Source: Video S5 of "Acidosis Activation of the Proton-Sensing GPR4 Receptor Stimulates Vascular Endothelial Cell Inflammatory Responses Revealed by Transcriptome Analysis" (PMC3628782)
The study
The authors culture primary human umbilical vein endothelial cells (HUVEC) in media of different pH and test what the proton-sensing receptor GPR4 does in their gene expression and in their interaction with blood cells. HUVEC carry either an empty vector or a GPR4 overexpression construct.

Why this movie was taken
It is one of six clips from a parallel plate flow chamber assay (vector or GPR4 cells, each at pH 8.4, 7.4 or 6.4). Here a monolayer of GPR4-overexpressing HUVEC was treated for 5 h with pH 7.4 medium, then U937 human monocytic cells (1×10^6 per ml) were flowed over it for 5 min at a wall shear stress of 0.5 dyne/cm2 while video was taken. Single panel, apparently transmitted light with an orange tint; no fluorescent marker is shown. The paper describes Video S1 as a 15-second clip; this one is probably similar, but its length, position within the 5 min, flow direction and scale are not stated. No clock or scale bar.

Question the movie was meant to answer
How do U937 cells behave as they flow over GPR4-overexpressing HUVEC treated at pH 7.4, and do any roll on or attach to the monolayer?

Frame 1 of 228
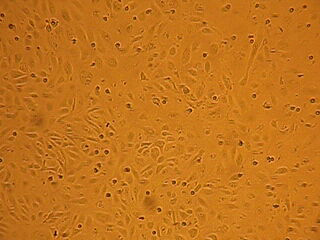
The endothelial monolayer lines this chamber as a vessel wall would, and U937 monocytic cells are the passing leukocytes it may capture. In inflamed endothelium generally, selectins on the wall form brief, quickly breaking bonds with leukocyte ligands such as PSGL-1, so cells roll. VCAM-1 and ICAM-1 binding to activated integrins (VLA-4, LFA-1) can then stop them. GPR4 senses protons through extracellular histidines and signals largely through Gs and cAMP. At pH 7.4 it is expected to be only partly active, so this clip tests whether extra receptor makes the wall sticky without frank acidosis. The low shear, 0.5 dyne/cm2, gives bonds time to form.

The HUVEC are spread flat, polygonal to spindle-shaped, with faint borders that make it hard to judge whether the layer is fully continuous. Several dozen compact, round, refractile cells are scattered over them, most single and some in pairs or small clusters; these are probably U937, though a few could be rounded, dying HUVEC. Many are sharply outlined, which places them near the focal plane of the endothelium but does not show whether they are attached, rolling or drifting. Attachment can be judged only from which cells hold their place against the endothelium as flow continues.

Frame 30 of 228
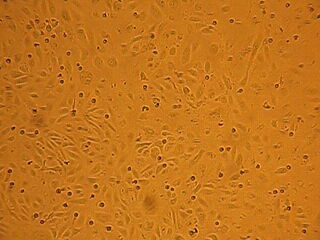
Flow is carrying most of the U937 cells past the endothelium without capture, but the wall briefly holds a few. Nearly every round cell from the first frame has left its place and others have replaced it. Those that can be followed move in one shared direction, mostly at one cell diameter per frame or somewhat faster, and their steady advance fits cells drifting in fluid close to the wall.

The exceptions are informative. One U937 stops abruptly beside an elongated HUVEC, creeps less than one diameter in about eleven frames, then resumes drifting as other cells brush past it. Another crosses the curved HUVEC in halting steps, pausing twice before regaining its pace. A doublet has now come to rest where the first cell had been held. Abrupt stops and restarts under flow are what transient adhesive tethers look like, probably a few selectin or integrin bonds, although snagging on a raised HUVEC edge could also slow a cell. None becomes a lasting arrest in this stretch.

Several bodies do keep their positions throughout and were present at the start; these may be U937 that attached earlier or rounded endothelial cells. The HUVEC keep their shape and position.

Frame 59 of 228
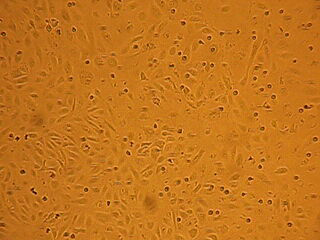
The endothelium lets go of the doublet it had stopped: the two U937 stay beside the elongated HUVEC for about ten frames in all, creep forward, then drift off at about one diameter per frame. Other cells soon cross the same spot at full pace. A second U937 almost stops for about two frames at the edge of the HUVEC just upstream of the long spindle cell, then leaves over the next few frames. These look like transient tethers that break under load; a raised cell edge is a weaker explanation, because cells on nearly the same path go by unslowed.

Most monocytes show no such braking and keep a nearly constant pace of about one cell diameter per frame or slightly more. Even a small clump passes the persistent irregular body on the monolayer without visibly being held. Differences in speed, with some cells only faint streaks, probably reflect height in the flow: fluid moves faster farther from the wall.

Holding is therefore rare and short here. In other work, U937 roll on E-selectin using PSGL-1 and CD44 [PMC6770432], so the limit may be too little E-selectin or VCAM-1 on these HUVEC. Of the bodies that stay put, several are irregular and pale-edged, more like rounded HUVEC than newly captured monocytes.

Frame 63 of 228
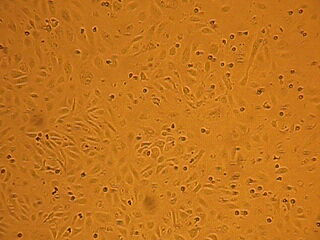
U937 cells are still being swept past the endothelium, now at clearly different speeds that mostly look hydrodynamic rather than adhesive. In one neighbouring pair, the faster cell covers about half again as much ground and overtakes its partner, while another pair keeps its spacing. One U937 overlies a curved HUVEC edge and carries on at unchanged pace, showing no tether. Faster cells probably ride higher in the shear gradient.

The slowest followed cell moves at roughly two-thirds of its neighbours' speed, so an irregular cell behind it nearly catches up. Weak, rapidly breaking selectin bonds could do this, but its advance is even, without the stop-and-go of rolling, so closer wall contact or smaller size is the simpler explanation. If the clip lasts about 15 seconds, one diameter per frame is roughly the speed expected of an unbound cell just above the wall at this shear.

The few stationary bodies stay put, and no new monocyte arrests.

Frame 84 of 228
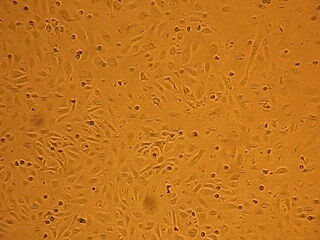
The endothelium captures no monocyte here, even in a fair test, because U937 aggregates offer it more contact area and more adhesion ligands than single cells do. An elongated clump is carried a long way across the monolayer at about one cell diameter per frame, and its speed varies little. A looser cluster passes directly over the elongated HUVEC, then on toward the curved ones, somewhat faster and without a clear pause. Its cells shift relative to one another, and the clump's outline changes, which fits tumbling in shear rather than being held by wall bonds.

A small dark U937 also advances evenly, a little faster than the clump, so drift speed does not simply follow size; height above the wall probably matters as well. The irregular bodies fixed on the HUVEC stay put as fresh monocytes pass them, and none clearly gains a lasting partner. A doublet was held for about ten frames earlier, so these aggregates show that larger contact area does not guarantee a tether; sticky places on the wall are probably sparse.

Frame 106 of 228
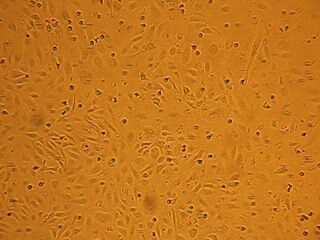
Over this stretch the endothelium exerts no visible braking on the monocytes: each U937 cell that can be followed keeps its own nearly constant speed, although those speeds differ two-fold or more. One moves past the fixed, triangular body on the monolayer at about one and a half diameters per frame without slowing. Another crosses an oval HUVEC at almost unchanged pace. An elongated clump also advances evenly, changing outline as it tumbles.

The slowest movers are tiny dark particles, probably fragments, travelling at about half a diameter per frame. This fits hydrodynamics, because a small body can sit lower in the shear gradient. One large U937 is harder to explain: it moves about a quarter slower than the cell behind, which steadily closes the gap. It never pauses, so near-wall drift is likelier than rolling, although very brief selectin bonds cannot be excluded.

Some bodies, including part of a small group, remain fixed on the HUVEC, but no new arrest is clear.

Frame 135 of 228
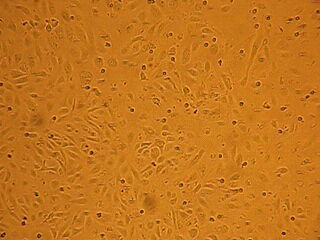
The endothelium keeps meeting fresh monocytes and captures none lastingly, though it seems to slow one. Near the upstream edge of the monolayer a U937 creeps at about 40% of its later pace for roughly five frames while a neighbour slips past, then speeds up. A weak, rapidly breaking tether could do this, though a low position in the shear gradient is also possible. Most others cross at about one to nearly two cell diameters per frame, each holding its own pace.

Two passing the HUVEC side by side give a useful comparison: one starts behind and overtakes a neighbour moving about 15% slower, yet neither pauses, so slightly different heights above the wall explain this pair better. Another pair travels as a unit with its spacing nearly unchanged, probably because the two cells adhere to each other more than to the endothelium. A small dark body keeps up with full-sized cells, which weakens my earlier suggestion that small bodies tend to travel more slowly.

The triangular body on the monolayer appears overlapped by a passing object but soon looks as before, having retained nothing. The HUVEC hold their shape; any change in adhesion-molecule expression, which generally takes hours, would have been set during the pH 7.4 treatment.

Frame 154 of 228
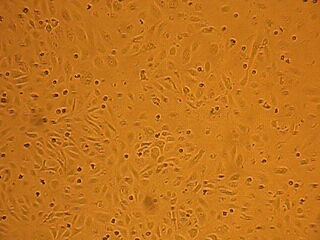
The endothelium is being offered more monocytes over this stretch, and it briefly brakes two of them. A small irregular U937 aggregate stalls on the long spindle HUVEC, advancing less than one diameter in about four frames, then moves off. Near the upstream edge, a U937 over elongated HUVEC drops to about a quarter of its usual pace for roughly five frames while others pass close by, then recovers. Sudden slowing followed by recovery fits short-lived wall tethers better than height in the flow, although contact with a raised cell edge or with passing cells could contribute.

U937 cells become noticeably denser over the upstream HUVEC, but the newcomers keep drifting downstream, so the rise reflects delivery by the flow rather than accumulation by adhesion. Local cell number alone would therefore be a poor measure of capture.

Most cells show only hydrodynamic differences. Two following similar paths past the elongated HUVEC each cover slightly more than one diameter per frame at a nearly constant rate, while a trailing cell moving about 40% faster closes on its leader. The fixed bodies, including a dark spot within a rounded HUVEC, stay put and gain no lasting partner.

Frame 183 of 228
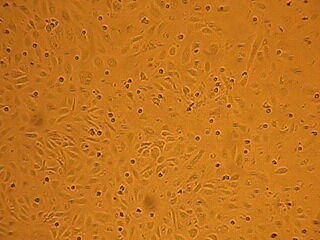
The endothelium again lets a multicellular target go. A U937 doublet passes over the elongated HUVEC at about one and a quarter cell diameters per frame, reorienting from lengthwise to crosswise as shear tumbles it. It closes a gap of more than five diameters on a single cell ahead to under two, while that cell holds a steady one diameter per frame. The doublet slows slightly at the end but never stops. Its rotation or interaction with the neighbouring cell's flow could explain this, and a fleeting selectin bond cannot be excluded.

Two other cells crossing the same HUVEC keep different but constant speeds, which argues against a patch of adhesive endothelium there. Monocytes briefly overlap the triangular body, but it is clear again now. A U937 also lies beside the tip of the long spindle HUVEC, much as one did earlier, but these appear to be different cells passing the same place. The dark spot in the rounded HUVEC stays put, and no new arrest is visible.

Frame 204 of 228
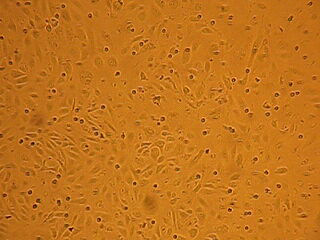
The endothelium now holds one monocyte. A U937 drifting at about one diameter per frame stops abruptly at the edge of the HUVEC just upstream of the long spindle cell's tip and stays there for the rest of the interval, about eighteen frames, moving no more than about a third of a diameter. The cell seen near this place in my last note had already passed on, and other cells go by on nearly the same path, one brushing right past the held cell without dislodging it. This is a real tether rather than slow drift, probably a small cluster of selectin or integrin bonds, although a snag on the HUVEC edge is possible.

Weaker braking occurs elsewhere. A U937 stalls for about three frames against the triangular body, then slides round it, which could be a physical obstacle. A dark irregular cell over elongated HUVEC and a round cell farther along each fall to about 40% of their pace for several frames before recovering.

Most monocytes are untouched and keep their own steady speeds. The irregular body at the centre of the monolayer looks darker now, probably because a passing cell overlies it; whether it holds that cell cannot yet be judged.

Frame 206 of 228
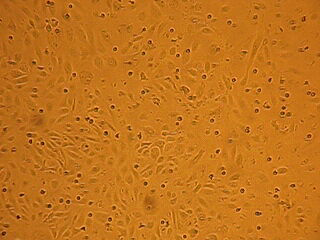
The endothelium keeps its hold on the U937 just upstream of the spindle HUVEC's tip: that cell does not move at all in these two steps and has now been held for about twenty frames, roughly 1.3 seconds if the clip lasts about fifteen. In other work, a neutrophil tethered in a living venule was held for about a third of a second before rejoining the flow [PMC4474963], so this is long for a passing tether but not yet firm arrest.

The central irregular body, by contrast, retained nothing: it turns pale-edged again within one frame and keeps its place, because the cell that seemed to overlie it has passed. 

Hydrodynamic differences between the other U937 cells persist. Two neighbours downstream differ about two-fold in speed, and the faster closes a gap of more than two diameters until the cells sit almost side by side. A small clump travels at roughly one and a half diameters per frame and turns crosswise, as expected of an aggregate tumbling in shear. Another U937 reaches the upstream edge of the oval HUVEC at a nearly constant one diameter per frame; two steps are too few to exclude a brief tether there.

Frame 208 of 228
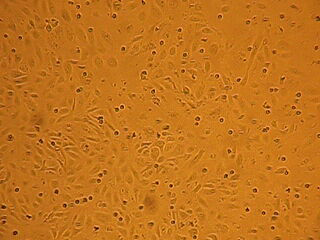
The endothelium releases the monocyte it had held near the spindle HUVEC's tip. That U937 shifts by about half a diameter in each of these steps, so its tether has broken after about twenty frames without any visible collision; the pull of the flow and the short life of its bonds are probably enough. It did not go on to firm arrest.

The monocyte that had just reached the upstream edge of the oval HUVEC was not held: it crosses the cell at about one diameter per frame and is now at its downstream end, which makes a tether there less likely.

The flow, not adhesion, creates a misleading row of four cells over the HUVEC upstream. One U937 moving more than twice as fast as its neighbour overlaps it, then emerges ahead, while the slower cell keeps advancing. They probably pass at different heights in the shear gradient, so the row is a momentary alignment, not a string of cells recruited by an adherent one.

Another U937 now overlaps the triangular body after a steady approach; whether it stays cannot yet be judged.

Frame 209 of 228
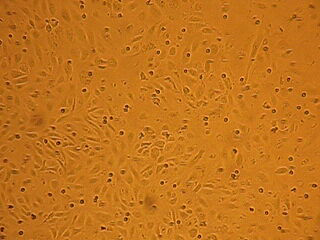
The endothelium also fails to keep the monocyte that lay over the triangular body, settling the question left open in my last note: that U937 is now just downstream, having moved about one and a half diameters, and the body is bare again. The monocyte at the end of the oval HUVEC has likewise moved off by about one diameter. Another that seemed joined to the tip of an elongated HUVEC has drifted clear at the same pace, so these contacts were chance alignments rather than tethers.

The upstream row of four breaks up within this one step, supporting its reading as a momentary alignment. Its members advance by roughly one to two diameters; the third probably catches the leader, leaving the two side by side. Height differences in the shear gradient remain the simplest explanation.

No new arrest is visible, though bonds shorter than one frame would escape notice.

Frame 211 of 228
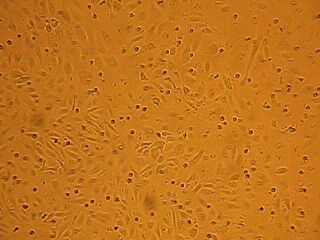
The monocyte freed from its tether drifts away from the endothelium's holding site. The slow U937 now passing the spindle HUVEC's tip is the one that had been stopped just upstream for about twenty frames; it covers just under one diameter per frame, about half the speed of the cell closing on it from behind. Its low speed shows that it still travels close to the wall, and a remaining weak bond cannot be excluded.

Another U937 is now being braked: as it leaves an oval, granular HUVEC it falls from a steady three-quarters of a diameter per frame to about a third. That drop within one step fits a short tether better than height in the flow.

Elsewhere cells pass freely. The U937 that left the oval HUVEC downstream and the one released from the triangular body both keep moving at slightly over one cell diameter per frame. A faint, poorly focused cell covers nearly four diameters per frame and overtakes a close pair, so it probably travels well above the wall. Within that pair the rear cell draws level and edges ahead, showing the two were not firmly bound.

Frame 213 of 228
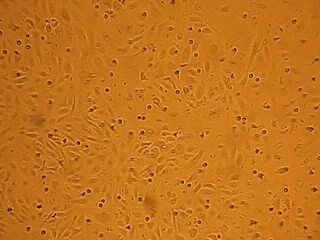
The endothelium no longer holds the monocyte freed near the spindle HUVEC's tip: it keeps drifting away at just under one cell diameter per frame, with two almost equal steps, while the faster cell behind halves the gap. Even drift after release suggests no second tether has formed.

The braked U937 at the downstream edge of the granular HUVEC is beginning to recover. It still covers less than half a diameter per frame, about half its earlier pace, but its steps are lengthening, as expected when a weak tether yields. It has slowed without ever stopping fully.

Monocytes also pair by collision in the flow. Two cells moving at over one and a half diameters per frame come to touch because the rear one is slightly faster; whether they adhere is unclear. A different pair, lying crosswise, keeps its spacing at about two diameters per frame, so its cells may be joined.

The dark spot in the rounded HUVEC stays put as a U937 drifts alongside. A cell arriving at about three diameters per frame now overlies the oval HUVEC; its retention cannot yet be judged.

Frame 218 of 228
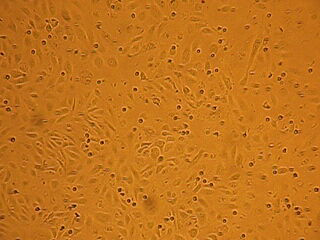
The endothelium still holds no monocyte, and the shear flow keeps rearranging U937 cells in ways that only resemble recruitment. A column of cells over the elongated HUVEC forms as one cell, moving at about one and a half diameters per frame, catches a neighbour covering about one. Both keep advancing. The U937 at the curved HUVEC looks seated there, but it arrived at more than three diameters per frame without slowing, so it is probably higher in the flow.

Following touching pairs shows which bonds hold. In one, the rear cell passes over its partner and pulls several diameters ahead, each at constant speed, so they were not bound. Another doublet keeps its spacing for three steps at over two diameters per frame, perhaps through cell-to-cell adhesion.

The oval HUVEC is bare again, answering the question left in my last note. The triangular body remains fixed as another U937 nears it. Rolling would probably show halting steps, and none are seen, though sub-frame tethers remain possible.

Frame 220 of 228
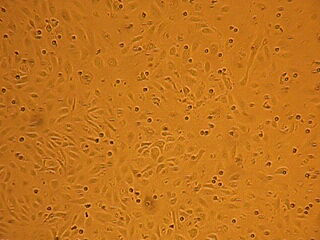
The endothelium lets go of every monocyte my last note left open. The U937 nearing the triangular body crosses it at about one cell diameter per frame and is now just downstream, its pace unchanged. The cell that looked seated at the curved HUVEC has gone on at more than three diameters per frame, confirming it was passing above. Another U937 crosses the oval HUVEC at roughly one diameter per frame; its second step is slightly longer, too small a difference to indicate a tether.

Shear pulls the column over the elongated HUVEC apart: its cells advance by about one to two diameters per frame, leaving a pale-edged stationary body that is probably endothelial. A downstream cluster rearranges too, as one fast cell draws ahead of two slower ones, so those cells were not firmly joined. The touching doublet stays together at about two diameters per frame, favouring cell-to-cell adhesion. No new arrest is visible, although sub-frame selectin bonds remain possible.

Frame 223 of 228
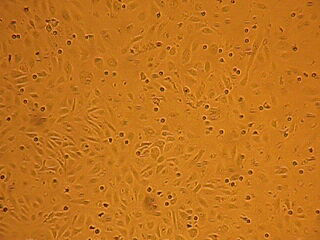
The endothelium briefly stops one monocyte. A U937 crossing a HUVEC near the edge of the view at about three-quarters of a diameter per frame slows at the cell's downstream side over three steps and is now almost still. The fall is too abrupt for a gradual change of height in the flow, so a short tether is likely; whether it lasts cannot yet be judged.

Contacts between monocytes are weak as well. Two touching U937 downstream come apart at once, the front one covering about two and a half diameters per frame and the rear one about one and a half. If this is the doublet I thought was held by cell-to-cell adhesion, that reading was wrong. Four clustered U937 split into two faster cells at about two diameters per frame and two slower ones at about one, as expected at different heights in shear. One doublet does stay together while turning.

The cell at the downstream end of the oval HUVEC drifts off evenly, leaving it bare. A U937 reaching the triangular body slows by roughly a fifth, which could reflect flow disturbed by that body or a fleeting selectin bond; another has just reached the curved HUVEC at a nearly constant two diameters per frame. Neither one's retention can yet be judged.

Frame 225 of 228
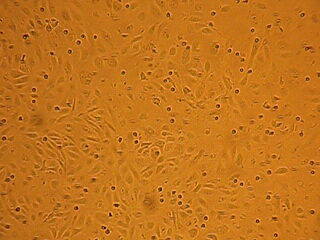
The endothelium does not keep the monocyte it had nearly stopped: the U937 at the downstream side of its HUVEC starts moving again, at somewhat less than half a diameter per frame, about half its earlier pace. Such a stop followed by creeping fits a tether that is stretching or being replaced by another weak bond.

Neither of the other monocytes left open is captured. The U937 that reached the triangular body crosses it in two nearly equal steps of about one and a half diameters per frame and leaves it bare, so its slight slowing did not lead to capture and disturbed flow explains it better. The one at the curved HUVEC carries on at about two diameters per frame and now overlies the rounded cell beyond.

Contacts between monocytes remain mostly loose. The group of four keeps spreading, with two members at about one diameter per frame and two near two. A touching pair near the spindle HUVEC also separates, while one doublet advances together with little change in spacing, so cell-to-cell adhesion remains possible there.

The faster leader of the four has just reached the oval HUVEC; whether it passes cannot yet be judged.

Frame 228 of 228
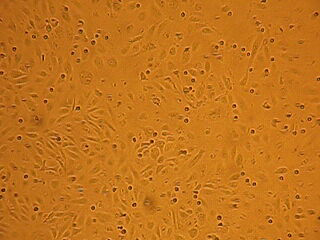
The endothelium ends the clip without firmly arresting a monocyte that can be followed. The U937 that had been creeping beside its HUVEC regains a pace of nearly one diameter per frame, so its hold lasted only about five frames. The U937 that reached the oval HUVEC crosses it at one and a half to two cell diameters per frame and leaves it bare. Another passes the triangular body in three almost equal steps of about one and a half diameters, and the cell over the rounded HUVEC also moves on.

A U937 covering more than two diameters per frame draws up behind two slower cells, making a short-lived line of three. Elsewhere a touching pair swaps order and separates; if this was the doublet I thought adherent, the bond was absent or weak.

Over this clip, HUVEC with extra GPR4 at pH 7.4 tethered a few U937 for a fraction of a second to little more than a second and released each one seen to stop, while most drifted by. Too little active selectin or VCAM-1 is probably why holds did not mature, though earlier attachment of the fixed bodies remains possible; the effect of GPR4 or acidosis needs the matched vector and pH 6.4 clips.

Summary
Endothelium captures leukocytes when selectins slow them and VCAM-1 or ICAM-1 then holds their integrins. GPR4, which senses protons and signals largely through Gs and cAMP, could alter that adhesion programme. There is no clock; a companion clip described as 15 seconds has 225 frames, so one frame is probably about 1/15 second.

Most U937 drift over the HUVEC in one direction, mostly at one to two diameters per frame, each at a nearly constant pace. Speeds differ up to four-fold, probably because cells ride at different heights in the shear gradient. A few are braked. One U937 (frames 5–16) and then a doublet (28–38) stop at the same place beside an elongated HUVEC; another cell halts twice over the curved HUVEC (9–19). Shorter stalls follow (48–51, 142–147, 189–199, 209–213, 221–226). The longest hold, about twenty frames, is just upstream of the spindle HUVEC's tip (186–206). All these cells leave. Aggregates mostly tumble past, and most touching pairs separate. The HUVEC keep their shape, and a few bodies stay fixed throughout.

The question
Most U937 flow past without attaching, but the HUVEC do tether a few for a fraction of a second to about 1.3 seconds. About 3% of the long tracks fall below 40% of their own usual speed for three frames, and no dark body is gained between the start and end of the clip, so no firm arrest is seen. Frames 5–16, 28–38 and 186–207 show capture and release best. Other cells cross the same sites at full speed, which favours transient bonds over fixed obstacles, though snagging on HUVEC edges is not excluded. The fixed bodies could include U937 attached earlier, although several look like rounded HUVEC. In earlier static work, pH 7.4 left E-selectin, VCAM-1 and ICAM-1 at basal levels, while acidosis raised them, more so with extra GPR4 [PMC3217975], which fits sparse, weak holding here. With the same measure of bodies newly held for about seven frames or more, this clip gives 6 episodes (five cells or aggregates), vector cells at pH 7.4 give 10, vector cells at pH 6.4 give 33 and GPR4 cells at pH 6.4 give 130. One clip of each condition suggests, but cannot prove, that holding needs acidosis and is strengthened by GPR4.

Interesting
1. Two successive captures occur at one spot (frames 5–16 and 28–38), yet later cells pass it freely. A patch of endothelium with more E-selectin or VCAM-1, a gap exposing matrix to VLA-4, or a raised cell edge could explain it. Confidence in the holds is high, in the cause low. The HUVEC vary in shape with faint borders, so stain GPR4, VE-cadherin, E-selectin and VCAM-1, and repeat with blocking antibodies.

2. A dark spot stays within a rounded HUVEC throughout while monocytes pass. It could be a U937 attached earlier or beneath the endothelium, or a condensed nucleus in a dying HUVEC. My confidence in its persistence is high, in its identity low. Label U937 before perfusion, stain for CD45, VE-cadherin and cleaved caspase-3, and image in depth.

3. U937 often pair, but most followed pairs separate, suggesting collision or overlap; a few stay together over short stretches, so weak cell-to-cell adhesion is possible. Confidence is moderate for separation, low for adhesion. Use high-speed imaging that resolves height, and test EDTA or integrin-blocking antibodies on doublet lifetime.

